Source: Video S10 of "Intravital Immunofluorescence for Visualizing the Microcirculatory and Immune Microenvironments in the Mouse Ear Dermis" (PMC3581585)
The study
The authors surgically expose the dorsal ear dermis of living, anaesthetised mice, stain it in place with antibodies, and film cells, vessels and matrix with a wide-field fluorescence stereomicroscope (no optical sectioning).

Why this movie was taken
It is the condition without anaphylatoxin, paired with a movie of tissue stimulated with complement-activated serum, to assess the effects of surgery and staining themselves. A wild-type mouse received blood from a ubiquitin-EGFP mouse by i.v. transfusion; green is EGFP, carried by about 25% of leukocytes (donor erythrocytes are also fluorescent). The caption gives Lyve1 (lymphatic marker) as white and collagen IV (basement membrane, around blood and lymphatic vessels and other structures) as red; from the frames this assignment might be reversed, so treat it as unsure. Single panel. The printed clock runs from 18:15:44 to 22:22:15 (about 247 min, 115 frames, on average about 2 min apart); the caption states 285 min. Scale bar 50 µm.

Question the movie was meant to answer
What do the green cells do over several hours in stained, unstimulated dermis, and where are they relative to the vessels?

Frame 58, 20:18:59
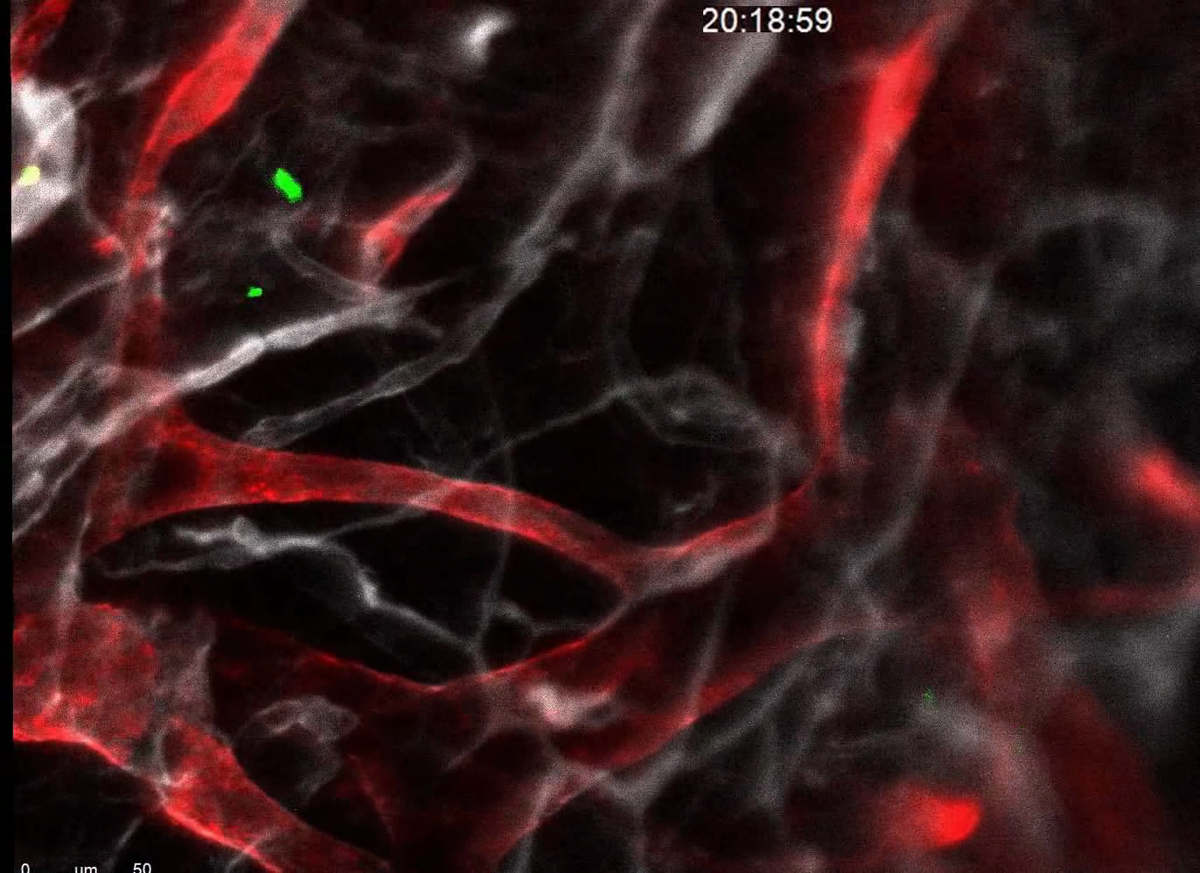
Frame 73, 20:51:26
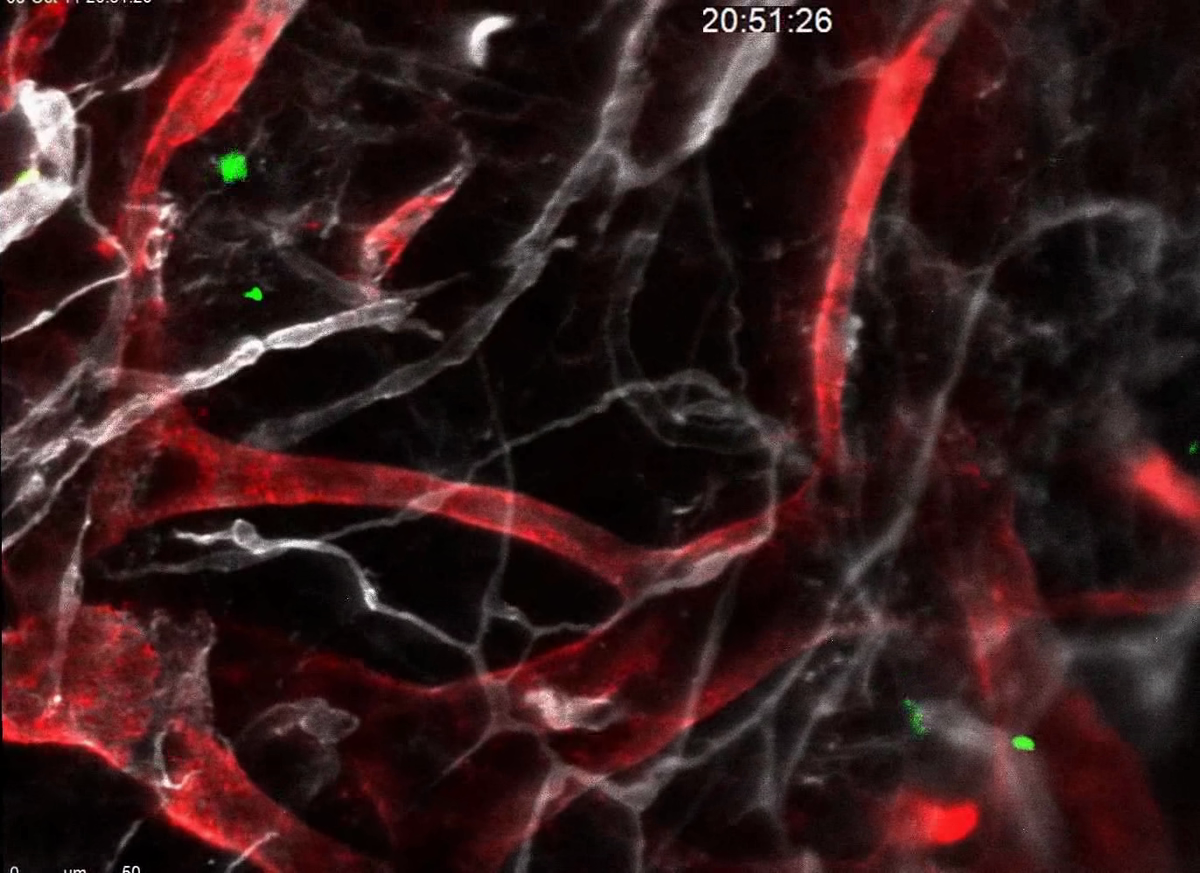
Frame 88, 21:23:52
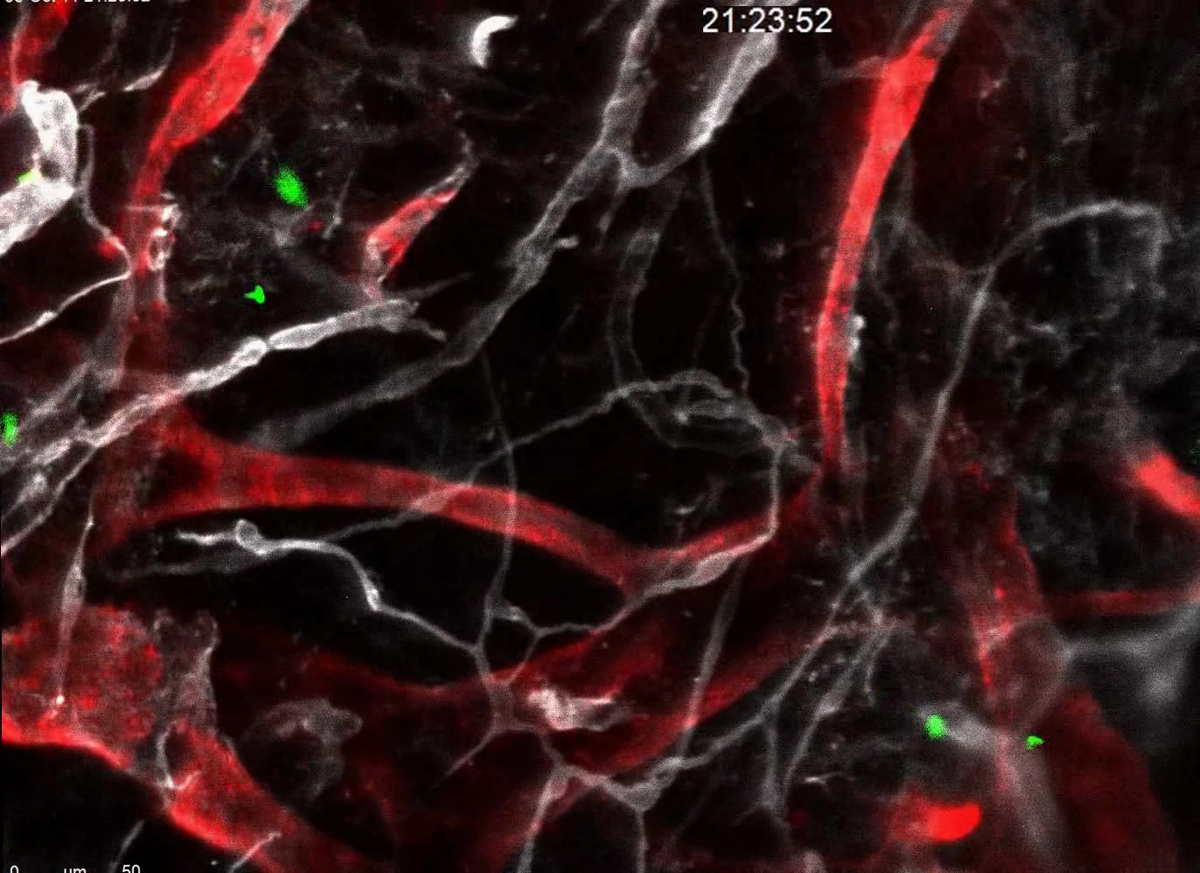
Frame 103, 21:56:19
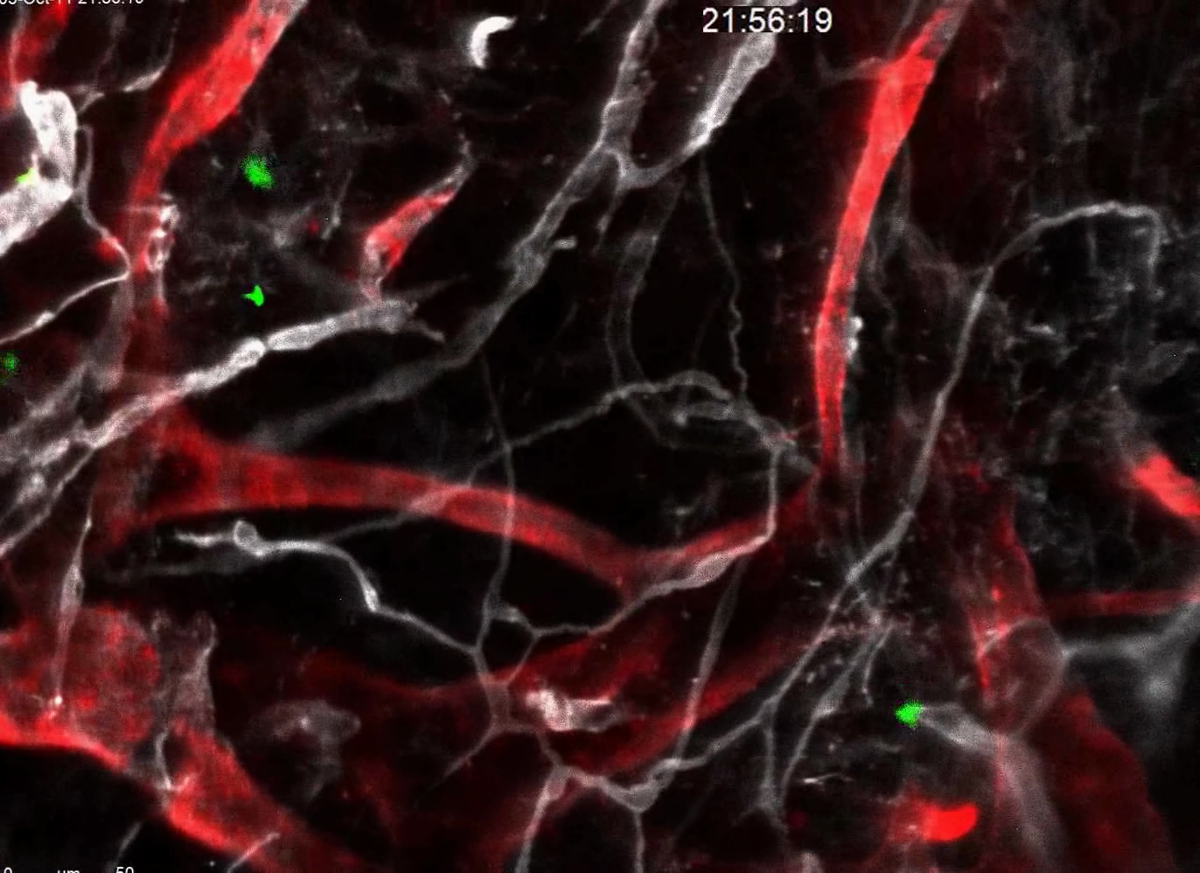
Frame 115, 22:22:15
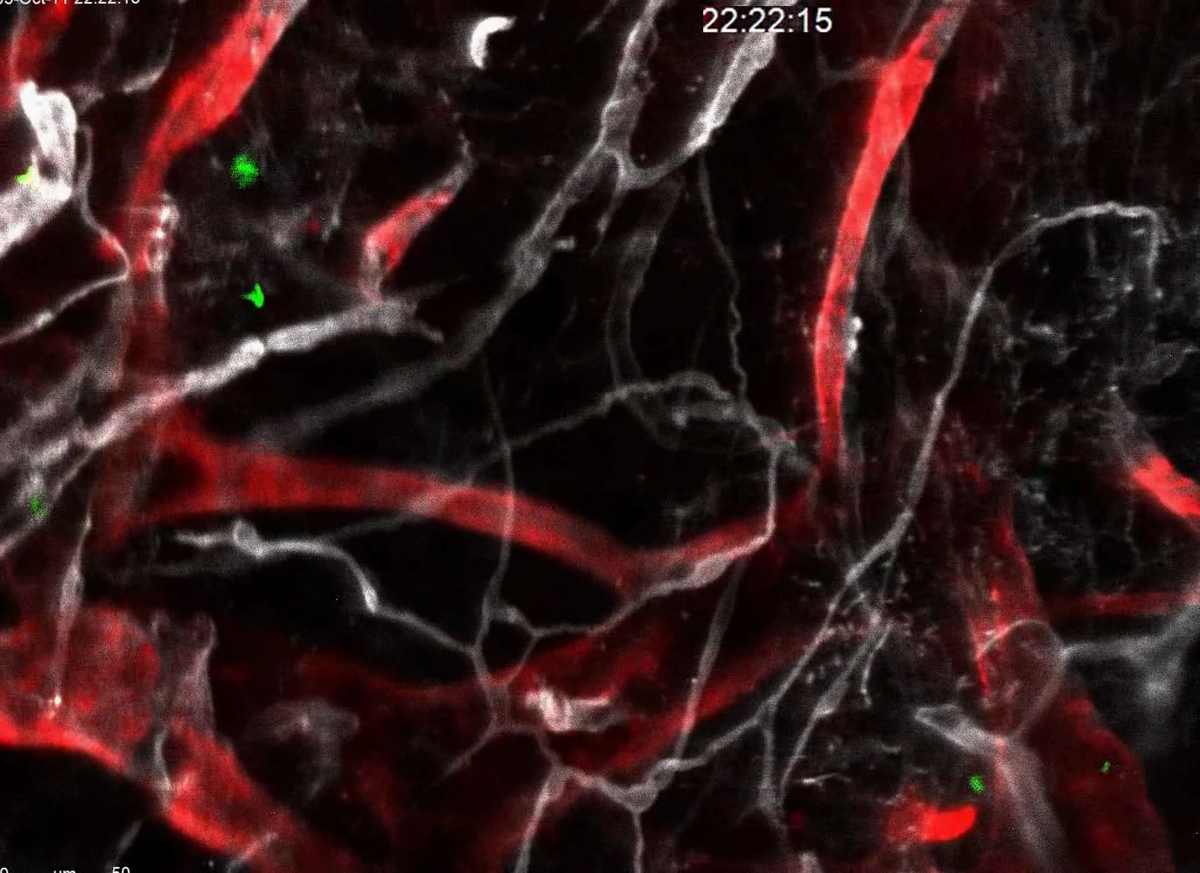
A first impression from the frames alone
The main leukocyte loses definition while the vessels and compact object gain it, suggesting it lies at a different depth. Seen: until about 20:18 the main leukocyte has crisp edges while the vessels are hazy. Later the vessel walls and compact object become better resolved, while the leukocyte becomes granular, soft-edged and, after about 21:17, dimmer. Inference: uniform loss of excitation does not explain this opposite trend; the focal plane probably shifted toward the vessels and away from this cell, or the cell itself climbed or sank. The wide-field movie may therefore hold a depth cue the notes do not use: this cell may crawl above or below the vessel layer, which would also explain how it crosses a tube. Loss of EGFP by this cell alone remains possible.

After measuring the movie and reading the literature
Focus drift softens one immune cell
During the last two hours of this movie the focus slid through the skin, so different vessels became sharp in turn while one crawling immune cell, which was sharp at the starting focus, blurred; the change is mainly optical.

What cannot be tested comes first. The movie has one focal plane and no z-stack, so it cannot show whether the cell itself climbed or sank, which side is deeper, or what moved the focus.

The observation holds for the one main leukocyte. Its edge widens from about 4.5 px before frame 57 to 6.4 px at frames 83-88 and 7.8 px at the end. All 33 late frames exceed the early range's 90th percentile, and the trend survives control for size and shape, though weakened (0.75 to 0.54). Strong dimming comes later, after about frame 88. Two of two other measured EGFP objects brighten and sharpen meanwhile, the second noisily, so general bleaching or rescaling is not the reason.

The static tissue shows why. From frame 57 all 11 measured regions sharpen, but they peak in turn, first the horizontal red vessel and a thin vessel, then the left collector, then the V-shaped vessel, while the right side is sharp only at the end. Eight of the 11 blur again. In frames 75-115, 36 of 81 tiles sharpen while 33 blur. That is a focal plane moving through a thick or tilted tissue. Beside the cell, the lower connecting tube peaks at frame 62 and fades like the cell.

Several results go against a simple version. Across the whole movie 89 of 96 tiles sharpen and none blurs, so haze clearing may contribute near frame 57, and the cell contrasts with most nearby vessels only until about frame 80. Blur alone beats dimming alone at three of three stages, but the last stage fits poorly, and the later fits assume a display cut-off. Frames 107-109 are dim without extra blur, so some late loss of signal, shading or shape change is likely. The middle of the tube peaks early, at frame 19.

The interpretation is therefore partly supported: a focus shift is the best explanation of the softening, and the cell probably lay nearer the starting plane. That depth explains its crossing of a tube is not supported; the crossing came before the sweep, and the lower tube focuses near the cell's plane.

Large focus changes occur in two of four other movies, and opposite tile trends in two of four; the single-cell effect was not tested there. The authors acknowledge lack of z-sectioning, tried to stabilise focus, and refocus between vessel layers in Figure S3d. The sweep in S10 is not mentioned in the passages read. Its use is a caution: after frame 57, this cell's outline and brightness depend on focus.

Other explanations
1. Bleaching or EGFP loss in this cell alone: predicts unchanged edge width; the width rises in 33 of 33 late frames and dimming alone fits worse at 3 of 3 stages. The reader's refuter (total falls with unchanged width) is met only in its first half. As sole cause about 3%; as a late addition about 45%, supported by frames 107-109.
2. The cell itself moved in depth: cannot make static vessels peak in turn, so as sole cause about 4%; as an addition about 30%, untestable here.
3. Haze clearing (unbound antibody washed out): predicts that everything improves. 89 of 96 tiles do improve overall, which is for it; 8 of 11 regions blurring again, and 33 of 81 tiles blurring late, are against it. About 4% as main cause, possible as a contribution near frame 57.
4. Rounding, spreading or motion blur of the cell: shape control reduces the correlation from 0.75 to 0.54 but does not remove it. About 5% as main cause, probable small contribution.
5. Local shading: the dimmest frames cluster near x 219-224, y 182-187, so a position effect on brightness is possible.
6. Display rescaling: 2 of 2 other EGFP objects brighten under the same rendering. About 2%.

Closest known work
Nearest opened: PMC3581585, the source (keyword passages; Figures 2, 6, S1, S2, S3 viewed). Same tissue and instrument; S3d separates vessel layers by deliberate refocusing. What is left: the unreported, unintended focus sweep in S10 and its effect on the appearance of one EGFP cell.
PMC5943362 (passages opened): focal drift in time-lapse, 40 um corrected over 24 h; yeast, bright field.
PMC3758287 (passages opened): 3D tracking of zebrafish neutrophils from widefield or confocal data; not from accidental drift.
PMC7538907 (abstract only): 3D displacement from epifluorescence of beads.
PMC5347029 (abstract only): intravital confocal imaging of neutrophils in lymphatics.

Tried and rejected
Integrated EGFP as the deciding test: inconclusive because of saturation and a possible cut-off. Opposite tile trends over the whole movie: came out against (89 up, 0 down); present only in frames 75-115. A first, wide region for the connecting tube peaked at 79-82 because it held other fibres; the tight lower region peaks at 62, the tight middle region at 19. Fine tile map around the cell: noisy, not relied on. Sharpness without dividing by brightness: same order within a few frames. S11 cell edge widths: broad (3.9-7.2 px, n=45 at frame 56) but weakly related to brightness, not decisive. Depth sign and size: not assigned; a 10-20 um figure in my earlier draft rested on an assumed aperture and is withdrawn.

